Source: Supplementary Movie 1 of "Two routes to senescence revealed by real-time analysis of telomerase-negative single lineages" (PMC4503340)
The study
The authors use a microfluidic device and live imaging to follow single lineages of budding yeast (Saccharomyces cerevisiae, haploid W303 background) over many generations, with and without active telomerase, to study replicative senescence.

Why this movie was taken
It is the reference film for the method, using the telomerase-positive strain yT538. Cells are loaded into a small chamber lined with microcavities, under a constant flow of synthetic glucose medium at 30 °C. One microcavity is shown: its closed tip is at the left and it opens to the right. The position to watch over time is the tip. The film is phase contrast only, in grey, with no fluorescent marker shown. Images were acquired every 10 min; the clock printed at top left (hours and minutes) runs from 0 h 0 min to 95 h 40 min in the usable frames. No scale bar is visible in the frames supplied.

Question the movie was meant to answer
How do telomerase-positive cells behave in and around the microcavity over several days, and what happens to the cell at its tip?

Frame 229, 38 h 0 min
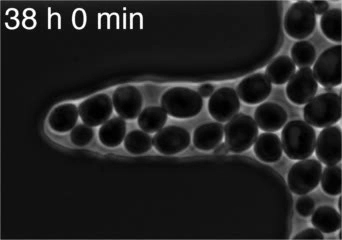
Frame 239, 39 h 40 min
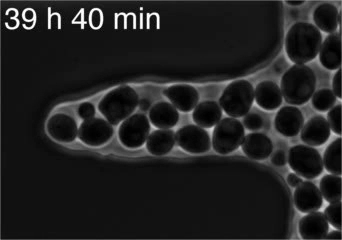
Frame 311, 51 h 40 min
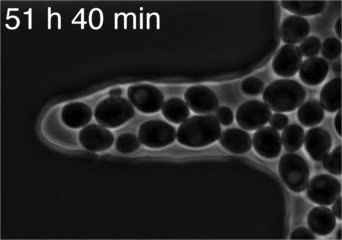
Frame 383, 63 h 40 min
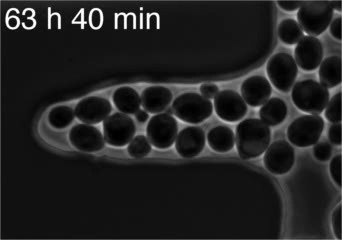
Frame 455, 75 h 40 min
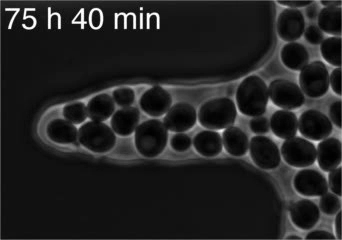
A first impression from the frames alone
Loss of cells outside the mouth often coincides with retreat of the tip cells. Seen: between 38 h 0 min and 38 h 10 min the wall above the mouth becomes bare while the leading cells begin to draw off the tip. Bare wall is also present at 33 h 20 min, just before the retreat noted at 33 h 50 min; at 65 h 30 min and 81 h 50 min, when the end is open; and at 91 h 10 min in the notes, when the tip cell slipped. Inference: cells packed outside the mouth may act as a loose plug, so that when flow removes them the cavity file relaxes outward. Tip retention would then be a collective property of the colony and not only of the tip cell. The link is imperfect: at 43 h 40 min the wall is partly bare with the tip held, and at 71 h and 76 h 30 min the tip is open with the wall covered.

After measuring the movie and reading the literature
Clearing outside the mouth does not predict retreat
In one four-day film, yeast cells drew back from the closed end of their pocket about as often when the wall outside was covered with cells as when it was bare, so the few matching moments are what chance would give.

The reader proposed that yeast packed outside the pocket mouth act as a loose plug, so that when flow strips them away the cells inside slide off the closed tip. No one removed those cells on purpose, so cause cannot be tested here; timing can. The moments quoted are real. Clearing comes first at 33 h 20 min and goes with the retreat at 38 h 10, 81 h 40 and 91 h 10 min; at 65 h the leader leaves before the clearing quoted.

Five chosen moments are not a rate, so I measured leader distance and bare wall in 516 frames. The tip is open in 34 of 113 bare frames and 123 of 403 covered frames, both 30%. At 45 retreats the wall is no barer than at random times (20.8 against 22.7 px, p = 0.88). Ten of 60 bare episodes lie within two frames of a retreat start; 10.3 are expected. Measuring again with the corners of the mouth included gives the same answer at retreats (p = 0.94), although there the tip is open in 35% of the barest frames against 29%, a correlation of 0.08 (p = 0.13). Clearings planted before half the retreats are found 97% of the time, before a third half the time, before a fifth hardly ever. So a usual link is refuted for this cavity and a rare one is not. Two other films, with 4 and 7 retreats, show nothing, and a third could not be measured.

What does go with retreat lies at the tip. Of 293 held frames, retreat starts next in 8 of 96 with the smallest tip cells, 14 of 97, and 22 of 100 with the largest (p = 0.007); bare wall gives 12 of 91, 17 of 97 and 15 of 105. A bud on the wall side of the tip cell preceded 11 of 22 retreats and 2 of 17 steady periods, but that score was not fully blind, half the retreats had no such bud, and the steady periods favour newborn cells. That daughters displace the tip cell is therefore inferred. Some apparent retreats are just a faint bud taking the tip.

The paper already reports that tip cells are soon replaced (mean stay 0.8 divisions, Supplementary Fig. 1a), attributes it to random budding, and tracks backwards to avoid ejected cells. It says nothing about cells at the mouth. Growth-driven outflow with wash-off at the open end is known in yeast chambers (PMC6624017). What remains is a negative result in one cavity.

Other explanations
1) Mouth cells are a plug and their loss usually lets the file relax outward (about 5%). For: frames 201-204, 547-548. Against: event, lag and episode tests null with a working positive control; outward file displacement shows no positive link to bare wall (r = -0.03 and -0.10, 456 pairs).
2) Occasional plug effect in under a third of retreats (about 10%). Not excluded: power 50% at 35%, 3% at 20%; weak positive hints in a check.
3) Retreat pushes cells out and causes clearing. No support: gap around 49 clearing onsets stays 12.8-16.9 px from -6 to +7 frames.
4) Shared slow trend. Real but small: gap 12.1 to 17.2, bare 15.5 to 19.9 px between halves; explains part of r = 0.07.
5) Drift or repeated frames. No repeated frames; drift smooth and followed.

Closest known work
PMC4503340 (source, opened): short residency at the tip and ejection are reported; no plug idea and no timing of retreats. PMC6624017 (opened; nearest outside paper): yeast in dead-end chambers are pushed to the open end by growth and washed away; same geometry, but no test of mouth clearing against dead-end retreat. PMC10718426 (opened): model of channels open at both ends, growth expels terminal cells; bacteria, no flow plug. PMC11657196 (opened): 22% escape from yeast traps, loss looks stochastic; different trap. Left as new: only a negative result in one cavity. The paper's ref. 16, on the device, was not found.

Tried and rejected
Two early segmentations counted grey open medium as cells and were dropped. The final mask still mislabels the middle of the widest open areas, so bare wall was read beside the wall; the empty-disc measure (null) may be understated. The strip measure missed the corners at the mouth and misdated 81 h 40 min; the contour measure was added to correct it, but it scores 33 h 20 lower (19 px against 34). First pass on other movies failed from mask leaks, repeated in a check. Positive control not repeated for the contour measure.

